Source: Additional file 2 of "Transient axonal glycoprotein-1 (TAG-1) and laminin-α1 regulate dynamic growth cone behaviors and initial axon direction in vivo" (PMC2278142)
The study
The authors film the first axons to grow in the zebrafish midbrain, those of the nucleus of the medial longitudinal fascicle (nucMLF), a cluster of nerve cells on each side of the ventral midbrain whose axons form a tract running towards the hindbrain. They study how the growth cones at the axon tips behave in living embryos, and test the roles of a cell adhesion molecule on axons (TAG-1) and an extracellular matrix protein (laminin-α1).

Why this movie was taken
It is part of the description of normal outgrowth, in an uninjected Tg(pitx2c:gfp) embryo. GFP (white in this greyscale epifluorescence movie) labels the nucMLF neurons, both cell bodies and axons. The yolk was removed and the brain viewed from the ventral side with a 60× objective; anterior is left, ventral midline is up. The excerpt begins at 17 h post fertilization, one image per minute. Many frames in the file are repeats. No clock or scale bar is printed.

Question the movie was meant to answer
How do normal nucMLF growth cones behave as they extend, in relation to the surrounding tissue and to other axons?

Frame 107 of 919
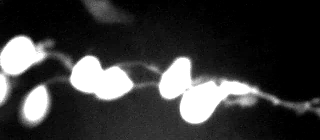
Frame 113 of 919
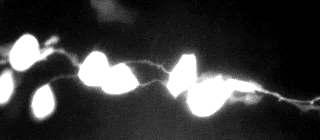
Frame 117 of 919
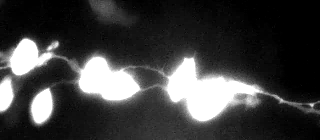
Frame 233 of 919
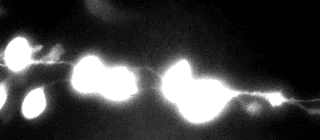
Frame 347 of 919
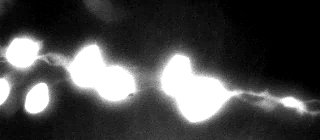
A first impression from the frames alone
One soma gives rise to a medial process that fails, regrows at about the same site, explores for hours and then joins the tract as a second root. Seen: a midline-directed finger (53–117) breaks up and disappears by about 233. A stub regrows there, lengthens toward the midline (419–655), compacts (681–755), swings caudally with a long filopodium (786) and reaches the rounded middle soma (864). By 838 two separate roots leave the soma and frame a dark window before converging. The notes treat this as a side process of a neuron that already has an axon. Inference: the older axon may instead come from a more anterior cell passing this soma, since processes enter from the anterior edge at 113. The medial process would then be this neuron's own late primary axon, correcting an early medial misdirection. A supernumerary neurite or two overlapping neurons are also possible. These readings mean different things for how normal nucMLF axons choose their first direction.

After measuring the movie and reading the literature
A misdirected axon retracts, then turns correctly
In one nerve cell of a normal zebrafish embryo, a short process pointing at the brain's midline beads up and is pulled back, a second one grows from about the same side in much the same direction, and after about two hours it turns towards the tail, a turn the original authors already describe.

In one neuron, at the left of this field, a process points towards the midline twice. From the first image a short medial finger stands beside the thin axon leaving the same side of the cell. Between about minutes 38 and 45 it pinches into beads. One bead then moves from 34 to 21 pixels from the soma centre over minutes 60-79 and meets a stub growing from the soma. 'Disappears, then regrows' therefore needs changing, but two results limit the alternative: the thread to the bead is near background at minutes 41-43, and the finger's early base merges with a broad lamella that later travels caudally. Whether the finger was this axon's first attempt is open.

The second process grows to about 13 micrometres beyond the soma (scale estimated) by about minutes 185-197, heading about 28 degrees medially. It shortens, its tip brightens, and near minutes 249-257 it swings caudally. Two shafts then run with a dark gap between them. At 46 pixels they remain apart to the end, and the tip is lost in the glare of the middle soma, so joining the tract is likely but not seen. Focus shifts at minutes 32-40 and 117 do not make these movements.

The most probable reading is that the process is this cell's own axon and that the older shaft comes at least partly from cells further forward. A line enters from the anterior side and a broad growth cone travels along the shaft. The deciding test, a single-cell fill, cannot be run here. The anterior kymograph was inconclusive, and a supernumerary neurite or overlapping cell remains possible.

The core event is the paper's own: Fig. 2b marks this growth cone, and the Additional file 2 legend describes extension outside the zone, collapse, retraction and fasciculation. The figure starts at about minute 138, after the beaded process. The text says redirection needed no contact with other axons, yet a side branch reaches towards or onto the older axon at minutes 149-155. The cause of the turn is untested.

None of the five other movies opened shows the full sequence on sampled sheets, and only one of those is uninjected; one bal growth cone also bends from a medial heading onto the tract. Early protrusions that retract before axon growth are known in zebrafish spinal neurons. What is left beyond the source paper is the beaded first process and stub, in a single cell.

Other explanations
1. SUPERNUMERARY NEURITE of a neuron whose own axon is the lower root. For: the lower root seems to leave the soma, and the broad growth cone appears at its caudal edge at frames 93-171 with no seen arrival. Against: the anterior line, and no branches in 51 uninjected axons. About 0.25.

2. OVERLAPPING SECOND CELL. For: widefield projection and a faint veil medial to the soma from about frame 705. Against: the base keeps its place on the soma edge as the soma drifts. About 0.12.

3. FOCUS, REPEATED FRAMES, BLEACHING. Explain the changes at frames 95-119 and the jump at 351, not the bead's inward movement, growth over frames 360-590 or the turn. About 0.03.

Separate question, nature of the FIRST finger (not exclusive with the above): (a) an earlier failed attempt of the same axon; (b) a side protrusion of the caudal lamella's growth cone, since their bases merge at frames 1-105 and the bead lies against the lamella at frames 141-190; (c) a transient pre-axonal protrusion as in spinal neurons, though those are long, paired and longitudinal. I cannot separate these; (a) about 0.45.

Trigger of the turn: tissue repulsion (authors) or the older axon. A side branch reaches towards or onto the older axon at frames 447-465 and short processes lie near its root at frames 747-777. Undecided.

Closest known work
NEAREST: PMC2278142 (source, opened): same cell, same retraction and turn. It also reports a TAG-1 morphant axon that collapses and re-emerges on the OPPOSITE side, never seen in uninjected embryos; here regrowth is on about the same side. Left as new: only the beaded first process and its stub, in 1 cell.

PMC6584357 (opened, passages): spinal neurons retract long paired basal protrusions before the axon, which arises anew (27 of 31 after full retraction). Similar retraction; here a stub persists.

PMC9638849 (opened, passages): small transient protrusions become restricted to the axon-forming side. Similar repeated trials; different cells.

PMC3087191 (opened, passages): without laminin-a1, retinal neurites extend and retract before one becomes the axon; wild-type axons emerge directly. Here the embryo is uninjected.

PMC4118263 (search abstract only): mouse MLF pioneers, Netrin attraction and Slit repulsion; cues, not this event.

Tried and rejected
Tip radius before minute 117 merged the process with the lamella and was capped at 45 px; not used. Length was re-measured with a 60 px cap. The left-edge kymograph, meant to show a growth cone arriving from an anterior cell, was inconclusive: the soma is only a few px from the image edge. Bead-to-soma thread contrast was near background at frames 123-129 and later contaminated by the lamella. Six literature searches gave no closer precedent than the source paper.

